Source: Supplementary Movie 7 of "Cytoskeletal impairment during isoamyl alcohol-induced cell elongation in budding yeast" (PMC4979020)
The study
The authors treat haploid Saccharomyces cerevisiae with isoamyl alcohol (IAA), a fusel alcohol already known to induce filamentous growth, and follow microtubules, actin and the proteins that link them.

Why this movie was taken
It belongs to a set of paired films, with and without IAA, of GFP-tagged cytoskeletal proteins in living cells. Here the strain is EY0986/GFP-Bim1; the GFP signal reports Bim1, a microtubule-binding protein that forms a complex with Kar9. Cells were grown for 16 h in liquid YPD with or without 0.5% IAA, then filmed on YPD agar with or without 1% IAA. The supplement lists this film as the 1% IAA condition, but the main text's citation of a neighbouring movie suggests that the with/without labels may be swapped, so the treatment is unsure. Single greyscale panel; one image every 2 min, with a printed clock running from 0 to 214 min. No scale is given for the movie.

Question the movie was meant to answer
Where is the GFP-Bim1 signal in the cell, and does its position change over time as the cell and any bud change?

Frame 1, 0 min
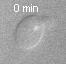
Bim1 is the budding-yeast EB1 protein: in other work it rides the growing plus ends of microtubules and also sits on the spindle and near the spindle pole bodies, the nuclear-envelope structures that nucleate all yeast microtubules. Through Kar9 it couples cytoplasmic microtubules to the myosin Myo2, which walks along actin cables into the bud. This pulls the nucleus toward the neck and aligns the spindle before division, so that mother and bud each receive a nucleus. The film asks where GFP-Bim1 sits as a cell grows and buds, and, by comparison with its paired film, whether isoamyl alcohol disturbs that. Which treatment this cell received is uncertain.

At the start one ovoid cell, outlined by transmitted-light shading, concentrates GFP-Bim1 in a single compact focus, off centre and closer to one end. At that end the outline extends into a faint, narrow projection, probably a small bud, although its tip is poorly resolved. The bright rim on one flank is optical relief, not cortical Bim1. A lone focus on the bud side would fit a spindle pole body with short microtubules, or a short spindle, already oriented toward the bud, but without a nuclear or tubulin marker I cannot tell these apart. No elongated spindle is evident.

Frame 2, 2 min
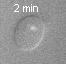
The microtubule array appears to be swivelling about the nucleus rather than being held in a fixed orientation. GFP-Bim1 still forms one assembly in the same half of the cell, but it lies about a tenth of the cell's width farther from the nearest flank, more than the cell itself drifts. It is now a short wedge tapering toward that flank, where before it was more compact and tilted differently. In other work, yeast cytoplasmic microtubules grow and shrink within a minute or two, and their pushing or pulling on the cortex moves the spindle pole body and nucleus. The wedge is probably a pole body with a short Bim1-decorated microtubule bundle, or a short spindle seen obliquely. A small change of focus could account for part of the difference.

The faint projection at the upper end is not resolved here. A bud would not disappear in two minutes, so it has probably slipped out of focus, and the cell is still best read as budded. One interval cannot separate directed movement from back-and-forth wobble.

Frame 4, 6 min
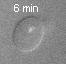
The Bim1-decorated microtubule array is moving away from the probable bud while its microtubules keep changing length or angle. GFP-Bim1 contracts from the wedge to a nearly round focus at 4 min, displaced toward the cell's midline by roughly an eighth of the cell's width, then reappears at 6 min as a tilted streak with a dimmer lobe on the side toward the upper end of the cell. The round stage could be a bundle that shortened, or one turned end-on. The later two-part shape would fit a pole body plus Bim1 on the tip of a short cytoplasmic microtubule; two pole bodies of a short spindle could look the same.

The cell drifts far less than the focus, so the pole body, and perhaps the nucleus with it, is being pushed or pulled inside the cell. Growing microtubules pressing on the bud-side cortex could do this, as could a pull from elsewhere. The move is opposite to Kar9–Myo2 transport toward a bud. The outline fades at the end nearest the dim lobe, where the relief contrast changes sign, so the bud cannot be followed here.

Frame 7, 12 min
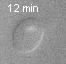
The Bim1-marked microtubule array is now swinging back and forth across the nuclear region. At 8 min the brightest GFP-Bim1 lies about a seventh of the cell's width farther from the bud side, near the cell's midline, completing a retreat of roughly a third of the width since 0 min with little matching cell drift. By 10 min it has swung back by about a quarter of the width, leaving a dimmer lobe on the side it came from. By 12 min it is a broad, faint streak in the same half of the cell, about a third of the width long.

Either the pole body, and perhaps the nucleus with it, is pushed or pulled by cytoplasmic microtubules, or Bim1 brightness switches between a pole body and a microtubule tip. The return argues against sustained transport to one site. In other work, astral microtubules pivot randomly about the pole body, which helps them find cortical anchors (PMC3983083). The streak could be a longer Bim1-decorated bundle or an array tilted into view; the cell edge softens too, so the dimming may be defocus rather than Bim1 loss. No clear bud outline or elongated spindle is resolved.

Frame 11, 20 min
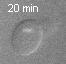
The Bim1-marked microtubule array keeps reorienting and slides a short way back from the bud side. GFP-Bim1 gathers from the dim streak into a bright, compact focus by 14 min, stays compact at 16, and at 18 tilts toward the upper end while shifting roughly a tenth of the cell's width away from it. By 20 min it is again a broad, dimmer streak with uneven brightness, spanning about a third of the cell's width. The recovery shows that the earlier dimming was not lasting Bim1 loss. Being brightest when most compact would suit a short rod, perhaps a preanaphase spindle, tipping end-on and back, but microtubules shrinking and regrowing, or focus changes, could look similar. The cell hardly drifts at 16–18 min, so this shift is internal, within the range of the earlier wobble.

A shaded edge and paler patch recur beyond the upper end nearest the array, roughly two-fifths of the mother's width across, which supports the first suggestion of a small bud there, although the neck is unresolved. No Bim1 focus is distinguishable in it.

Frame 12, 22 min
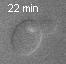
The budded cell's Bim1-marked microtubule array has moved toward the bud side of the mother. A rounded compartment is now outlined beyond the upper end, roughly half the mother's width. It is far too large to have grown in two minutes, so it probably came into focus; this supports reading the faint projection at 0 min as a bud.

GFP-Bim1 shifts toward the bud by about an eighth of the mother's width, while the mother's outline hardly moves, and its streak tilts to a new oblique angle. A bud of this size would suit a preanaphase cell whose short spindle is being drawn toward the neck by Kar9–Myo2 or dynein. The signal is also dimmer and hazier, so defocus may distort its shape, and larger excursions earlier reversed. No Bim1 focus is distinguishable in the bud, and nothing shows the array entering the neck.

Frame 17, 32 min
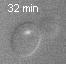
The microtubule array has not committed to the bud: it moves to and fro and keeps rotating in the bud-proximal half of the mother without entering the neck. GFP-Bim1 has already slipped back from the bud by about an eighth of the mother's width at 24 min, when it is a dim, upright streak. After a broad haze at 26 it sharpens at 28 into a bright, elongated rod about a quarter of the mother's width, lying nearer the bud again, and tilts obliquely at 30. At 32 it is a compact, slightly elongated focus that has slipped back once more, so the approach at 22 min was one of several transient excursions.

The rod would suit a short preanaphase spindle, although a pole body plus a microtubule tip remains possible. Its changing angle suggests cytoplasmic microtubules are not yet holding it along the mother–bud axis. The brightness recovery argues against lasting Bim1 loss; defocus probably explains much of the haze. The bud is faintly outlined but looks wider, about two-thirds of the mother's width by 32 min, with no distinguishable Bim1 focus.

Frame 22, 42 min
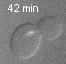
The microtubule array has settled closer to the bud neck as the bud enlarges, but the cell has not begun a visible anaphase. After a hazy, probably defocused stage at 34 min, GFP-Bim1 reappears at 36 about a tenth of the mother's width nearer the neck and roughly holds there through 42, while the mother barely moves. Its angle still switches: tilted across the mother–bud axis at 36 and 40, but pointing toward the neck at 38 and 42. By 42 it is a streak about a quarter to a third of the mother's width, tapering away from the bud.

This would fit a short preanaphase spindle, with cytoplasmic microtubules engaging the neck or bud cortex intermittently, probably through Kar9–Myo2 or dynein. A pole body with a Bim1-decorated bundle remains possible.

The bud, now sharply outlined, grows from about seven-tenths to more than three-quarters of the mother's width between 36 and 42 min, while the mother's width stays constant. It was about half at 22 min, so growth is being directed into the bud. No distinct Bim1 focus is visible in it.

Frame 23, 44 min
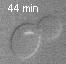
The microtubule array stays a short rod on the mother side of the neck, with no sign of anaphase. GFP-Bim1 now forms an even, slightly bowed bar, still about a third of the mother's width, instead of a streak brightest at its bud-facing end. That end barely moves while the far end swings, turning the rod roughly 15–20° away from the line to the neck. The array's centre hardly shifts.

Similar length with more even brightness would suit a preanaphase spindle that was tipped through focus at 42 min and now lies flatter in the focal plane. If the mother is a typical 5 µm wide, the bar would be about 1.7 µm, a plausible preanaphase spindle length, although a Bim1-coated cytoplasmic bundle is not excluded. The bud-facing pole may be loosely held while the other swings, but one interval cannot show tethering. No distinct Bim1 focus is visible in the bud.

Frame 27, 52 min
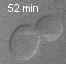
The cell has probably entered anaphase, driving its spindle through the neck into the bud. At 46 min the GFP-Bim1 rod is still short, brightest at its neck-facing end and pointing toward the neck. By 48 a faint extension reaches the neck, perhaps a cytoplasmic microtubule pulling on the bud-side pole. By 50 the rod is a thinner line, about half the mother's width, with its tip at the neck. At 52 a dim, broken, bent track runs from the mother through the neck into the bud, about a mother's width in total and partly distinct from the bud's bright relief edge.

If the mother is 5 µm wide, that is roughly 2.5 to 5 µm in two minutes, fitting the fast phase of anaphase known in yeast. It strengthens the spindle reading of the earlier rod. Bim1 spread over a longer, thinner spindle, plus defocus, could explain the dimming. A cytoplasmic bundle reaching into the bud is not excluded, since nuclei are unmarked.

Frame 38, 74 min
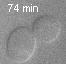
The spindle now spans both compartments, and the cell has probably finished anaphase and taken it apart. At 54 min a thin, straight GFP-Bim1 line runs through the mother to the neck, and a distinct focus lies well inside the bud on nearly the same line, away from the bright edge. From the line's far end to that focus is slightly more than a mother's width, nearly 6 µm if the mother is 5 µm wide. This is the clearest sign that one pole has entered the bud. At 56 only a fainter line toward the neck remains. By 60 it is replaced by a dim patch on the mother side of the neck and another in the bud, with no line between them; the mother's patch is still there at 62. A faint streak lies in the far half of the bud at 64, and only weak traces remain by 74.

In other work, spindle disassembly at mitotic exit comes before actomyosin-ring constriction (PMC4957831). Loss of the line with a patch left on each side fits that, but bleaching or defocus could also hide the signal, especially as the outlines soften. The bud grows to about nine-tenths of the mother's width by 60 min and then almost stops. It remains attached; septation is not resolved.

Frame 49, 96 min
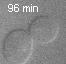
The pair is probably past mitosis, in late cytokinesis or early G1, with a weak Bim1-marked array now detectable in each cell. In the daughter a faint GFP-Bim1 focus is present at 76 min and at every time point from 80 to 88, always in the half away from the mother's far end and wandering only about a tenth to a fifth of the daughter's width. In the mother a small focus appears at 80 min deep in the cell, and one in the same region recurs at 94–96. Each is several times dimmer than the preanaphase rod but exceeds the texture of the cell interior, and each fades at other times, probably through defocus.

One weak array on each side supports the reading that each compartment received a spindle pole. A G1 cell has short microtubules around one pole body, so a small Bim1 assembly is expected. Mother and bud remain pressed together about 44 min after the probable spindle elongation. The notch between them persists, but a septum is not resolved. In other work, cytoplasm can be sealed off well before enzymes dissolve the septum, so attachment does not show failed cytokinesis, nor an isoamyl alcohol effect. Neither cell shows a clear new bud.

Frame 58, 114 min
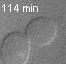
The mother's GFP-Bim1 assembly strengthens, so its microtubule array has persisted after the probable division. A small focus lies deep in the mother at 98–100 min, in the region where weak foci were seen earlier, then blurs into a broad patch at 102–104. It returns with a dimmer lobe at 108, becomes bright and compact at 110, and forms an oblique streak about a fifth of the mother's width at 112, before fading to haze at 114. The recovery argues that bleaching alone did not cause the earlier weakness.

The array shifts toward the bud-side flank by roughly a tenth of the mother's width, beyond the pair's drift. This would suit a G1 pole body with short, dynamic cytoplasmic microtubules pushing or pulling on the cortex. Reassembly for the next cycle is possible, but refocusing could also explain the brightening. The attached daughter shows only a much weaker patch at 110–112, and no new bud is visible, though the mother's far end is out of view.

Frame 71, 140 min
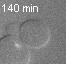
The mother has probably entered a second cycle and is orienting its microtubule array toward a new bud. GFP-Bim1 is a bright, compact focus at 116 min, a streak at 118 and a compact focus again at 122, then blurs. The haze lies closer to the old neck by 136–138 and sharpens at 140 into a bright wedge just beneath the new outline. After allowing for drift, the signal has moved nearly a third of the mother's width since 122 min, about as far as the largest first-cycle swing, but this time toward a bud. Kar9–Myo2 drawing a pole body or short spindle budward would explain this; defocus limits the timing.

The new compartment, a little under half the mother's width, is first clear at 140. It was probably growing out of focus, so the absence of a visible bud at 114 was weak evidence against budding. Its position beside the daughter fits axial budding, the known haploid pattern; the mother's edge breaks where it meets the compartment, which suggests it is the mother's bud. The daughter shows only faint, non-persistent patches, the clearest at 118 and 122, perhaps because it remains in G1.

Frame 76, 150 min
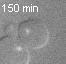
Each of the two cells now shows its own clear Bim1-marked microtubule array, as expected if the earlier division gave one pole body to each. A compact GFP-Bim1 focus appears in the daughter at 150 min, in the half facing the new bud. A weak patch is already present near that place at 144–148, so the array was probably there and a pole body with short microtubules turned or moved into focus. The earlier lack of a persistent daughter focus was therefore weak evidence about its cycle stage, and this focus does not show whether the daughter is still in G1.

The mother's array keeps moving and pivoting beneath the new bud without entering it: a flat streak at 142, then a dimmer patch at 144 that has swung away from the bud by about a fifth of the mother's width, a rod tilted toward the bud at 146, then compact at 148–150. It ends roughly a tenth of the mother's width farther from the bud than at 140, so the budward pull I inferred is not sustained. This resembles the first cycle's preanaphase wobble. A weak pale patch lies in the bud at 150, too diffuse to call a Bim1 focus.

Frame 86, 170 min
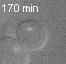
The daughter keeps one Bim1-marked microtubule array in the half facing the new bud, while the mother's array stays beneath that bud with no sign of anaphase. The daughter's GFP-Bim1 focus blurs into a faint patch at 152–156 min and is almost lost at 158–160. It returns as a short upright streak at 164 and a compact focus from 166 to 170, shifting between time points by up to about a seventh of the cell's width. Its recurrence strengthens the reading of a lasting pole body with short microtubules, though it does not tell us the daughter's cycle stage.

The mother's GFP-Bim1 is a compact, bright focus from 152 through 158, with a weak extension budward at 154 that could be a cytoplasmic microtubule. It becomes hazy at 160–162, partly recovers at 164–166 as the daughter's returns, and dims again by 168–170, ending as two dim lobes without elongating. The fading and recovery fit arrays passing in and out of focus better than bleaching or Bim1 loss. The bud's outline is visible through 158 and then lost, so neither its later growth nor spindle entry can be followed.

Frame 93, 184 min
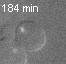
The daughter's Bim1-marked microtubule array is roaming back and forth more widely than before. GFP-Bim1 shifts toward the flank away from the mother's bright edge at 172 min, returns as an oblique streak at 174, moves deeper by 176–182, then lies close beneath that flank at 184. Several steps approach a fifth of the daughter's width while its outline barely moves. Dynamic cytoplasmic microtubules pushing or pulling on the cortex probably carry the pole body, and perhaps the nucleus. The reversals argue against steady Kar9–Myo2 transport; with no daughter bud resolved, this would suit G1 searching, although a short spindle is possible.

The mother's array stays near the junction with the daughter and does not elongate. Its haze sharpens at 180 into a compact bar that tilts at 182 and dims at 184. That recovery further argues against lasting Bim1 loss at 170, with defocus more likely. Entry into the mother's new bud still cannot be followed.

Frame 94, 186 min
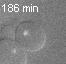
The daughter's Bim1-marked microtubule array has swung back from the cortex toward the cell interior, another reversal that fits searching rather than capture at one site. GFP-Bim1 moves inward by about a sixth of the daughter's width while the cell outline stays put. It also changes from an oblique streak reaching toward the flank into a compact focus with weak, short extensions on its inner side. If the cell is 4–5 µm wide, that is roughly 0.7–0.8 µm in two minutes, a rate that microtubules growing against the cortex and pushing the pole body could probably produce. Loss of a cortical pull is equally possible. A very faint patch remains near the former position; it could be Bim1 on a microtubule tip, but it barely exceeds background.

The mother's array holds its place near the junction and sharpens from a diffuse patch into a short upright bar, so the dimming at 184 min was probably tilt or defocus. It shows no elongation, and hence no sign of anaphase.

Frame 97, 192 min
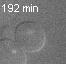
The daughter's Bim1-marked microtubule array continues inward from the cortex and spreads out as it goes, so the swing I called another reversal has carried on for several minutes in one direction. While the daughter's outline stays put, GFP-Bim1 moves roughly another sixth of the cell's width toward the centre, mostly by 188 min. At 190 it is a thin, faint oblique streak about a quarter to a third of the width, and at 192 a broad haze. The streak could be a short spindle tipping flat or a pole body with a longer Bim1-coated bundle; the haze that follows suggests defocus as well as spreading, and it has not lengthened as anaphase would require.

The mother's array pivots in place near the junction, from upright at 186 through tilted at 188 to lying flat at 190, without elongating. This is the unanchored, preanaphase-like behaviour seen in the first cycle. A faint curved edge beside the daughter may be the mother's new bud, but no distinct Bim1 focus is visible in it.

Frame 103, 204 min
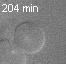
The daughter's Bim1-marked microtubule array makes another fast excursion, then stays near the cell centre and pivots. GFP-Bim1 gathers from haze into a bright, compact focus by 194 min, so the spreading at 192 was mostly defocus or tilt. The focus lies about a sixth of the daughter's width nearer the flank beside the mother's new bud, and slightly nearer still at 196. By 198 it has jumped inward by about a quarter of the width, while the outline barely moves. In a 4–5 µm cell that is about 1 µm in two minutes, possible for a pole body swinging around the nuclear envelope or for the nucleus being shifted. It then turns from an oblique rod at 200 to a nearly flat one at 202, before blurring. A short spindle or a pole body with a bundle both fit, and no daughter bud is resolved.

The mother's array stays near the junction, fading at 196–200 and sharpening at 202–204 without elongating. Over an hour after its new bud was first seen, anaphase is still not evident, but this alone does not show a delay or an isoamyl alcohol effect.

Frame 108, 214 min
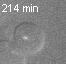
The daughter's Bim1-marked microtubule array has stopped roaming for now, and neither cell shows anaphase by the end of the film. The daughter's GFP-Bim1 is a faint patch through 206-210 min, then sharpens at 212 into a bright, oblique rod about a fifth of the cell's width. At 214 it is still within about a tenth of the width of its 204-min position. This would suit a short spindle or a pole body with a short bundle. With no daughter bud resolved, its cycle stage stays open.

The mother's array keeps its place near the junction, almost vanishes at 212 as the daughter's brightens, and returns at 214 as two dim lobes. The softened cell edges suggest a focus shift rather than Bim1 redistribution. The lobes could be the two poles of a short spindle, but they are too close together for an elongated one. Over the film, Bim1 follows one mobile assembly per cell body, apart from the probable spindle elongation near 52 min; no sustained, distinct bud-tip focus is resolved. Without a certain treatment label, none of this can be attributed to isoamyl alcohol.

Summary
Bim1 binds microtubules; in other work, with Kar9, it helps connect cytoplasmic microtubules to Myo2 and actin cables, orienting the spindle toward the bud. At 0 min the mother holds one GFP-Bim1 focus and probably a small bud. The array swings by up to a third of the mother's width, shifting, tilting and reversing in the bud-side half without entering the neck. The bud grows from about half the mother's width at 22 min to about nine-tenths at 60. By 36–44 min Bim1 is a short rod near the neck, probably a preanaphase spindle. It reaches the neck at 50, and at 54 min a thin line through the mother with a focus inside the bud marks probable anaphase. At 60 min faint patches lie on both sides. Weak foci recur in the daughter at 76–88 and in the mother at 80 and 94–100. The mother's array is bright by 110, and at 140 lies beneath a probable second bud. From 150 min the daughter also shows a clear array, which moves back and forth. Neither array visibly elongates by 214 min.

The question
The movie answers this partly. GFP-Bim1 is mainly one compact, internal assembly per cell body, a focus or short rod, with no sustained cortical or bud-tip focus resolved (0, 22, 170, 214 min). Its position does change: it wanders in the bud-side half, settles near the neck at 36–44, and probably extends through it at 50–54. The mother's array later approaches the new bud (122–140), and each cell has its own clear array from 150. Entry into the bud is best supported at 54 min; the 52-min track is dim and near a relief edge. Foci late in the film are as bright as early ones, so bleaching does not explain the weak period. Without nuclear or tubulin markers, spindle, pole body and cytoplasmic bundle are not separable. The uncertain label prevents attributing anything to isoamyl alcohol.

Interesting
First, the daughter shows no bud by 214 min, although the mother's probable second bud is visible at 140 and the daughter is by then about as wide as the mother. This could mean a daughter-specific G1 delay; Ace2 and Ash1 raise the size daughters need for Start (PMC2756959). Confidence is low to moderate, since a bud could be out of focus; z-stacks with Whi5 and septin markers would test it.

Second, the mother's array does not elongate for 74 min after that bud is seen, and about 160 min after the first anaphase. In the tubulin film with the same listed treatment, the mother's next spindle heads into its bud about 110 min after the first. Slow bud growth, checkpoint delay or an out-of-plane spindle could explain the difference. Confidence in an actual delay is low. Film tubulin, Spc42 and securin, with and without Mad2.

Third, this cell buds, probably divides and rebuds, whereas in the paired GFP-Bim1 film the array stays a short, two-lobed rod that wobbles for 122 min without elongating. The tubulin pair splits the same way: the film listed as treated shows a complete anaphase, while the one listed as untreated does not in the time points examined. Fusel alcohols inhibit translation initiation (PMC5597792), so slower division is expected in treated cells, and this pattern favours swapped labels with this cell untreated. Rounded cells and axial budding fit too. Confidence is low to moderate, with one cell per film. Score division, shape and bud scars in many cells under verified treatment.

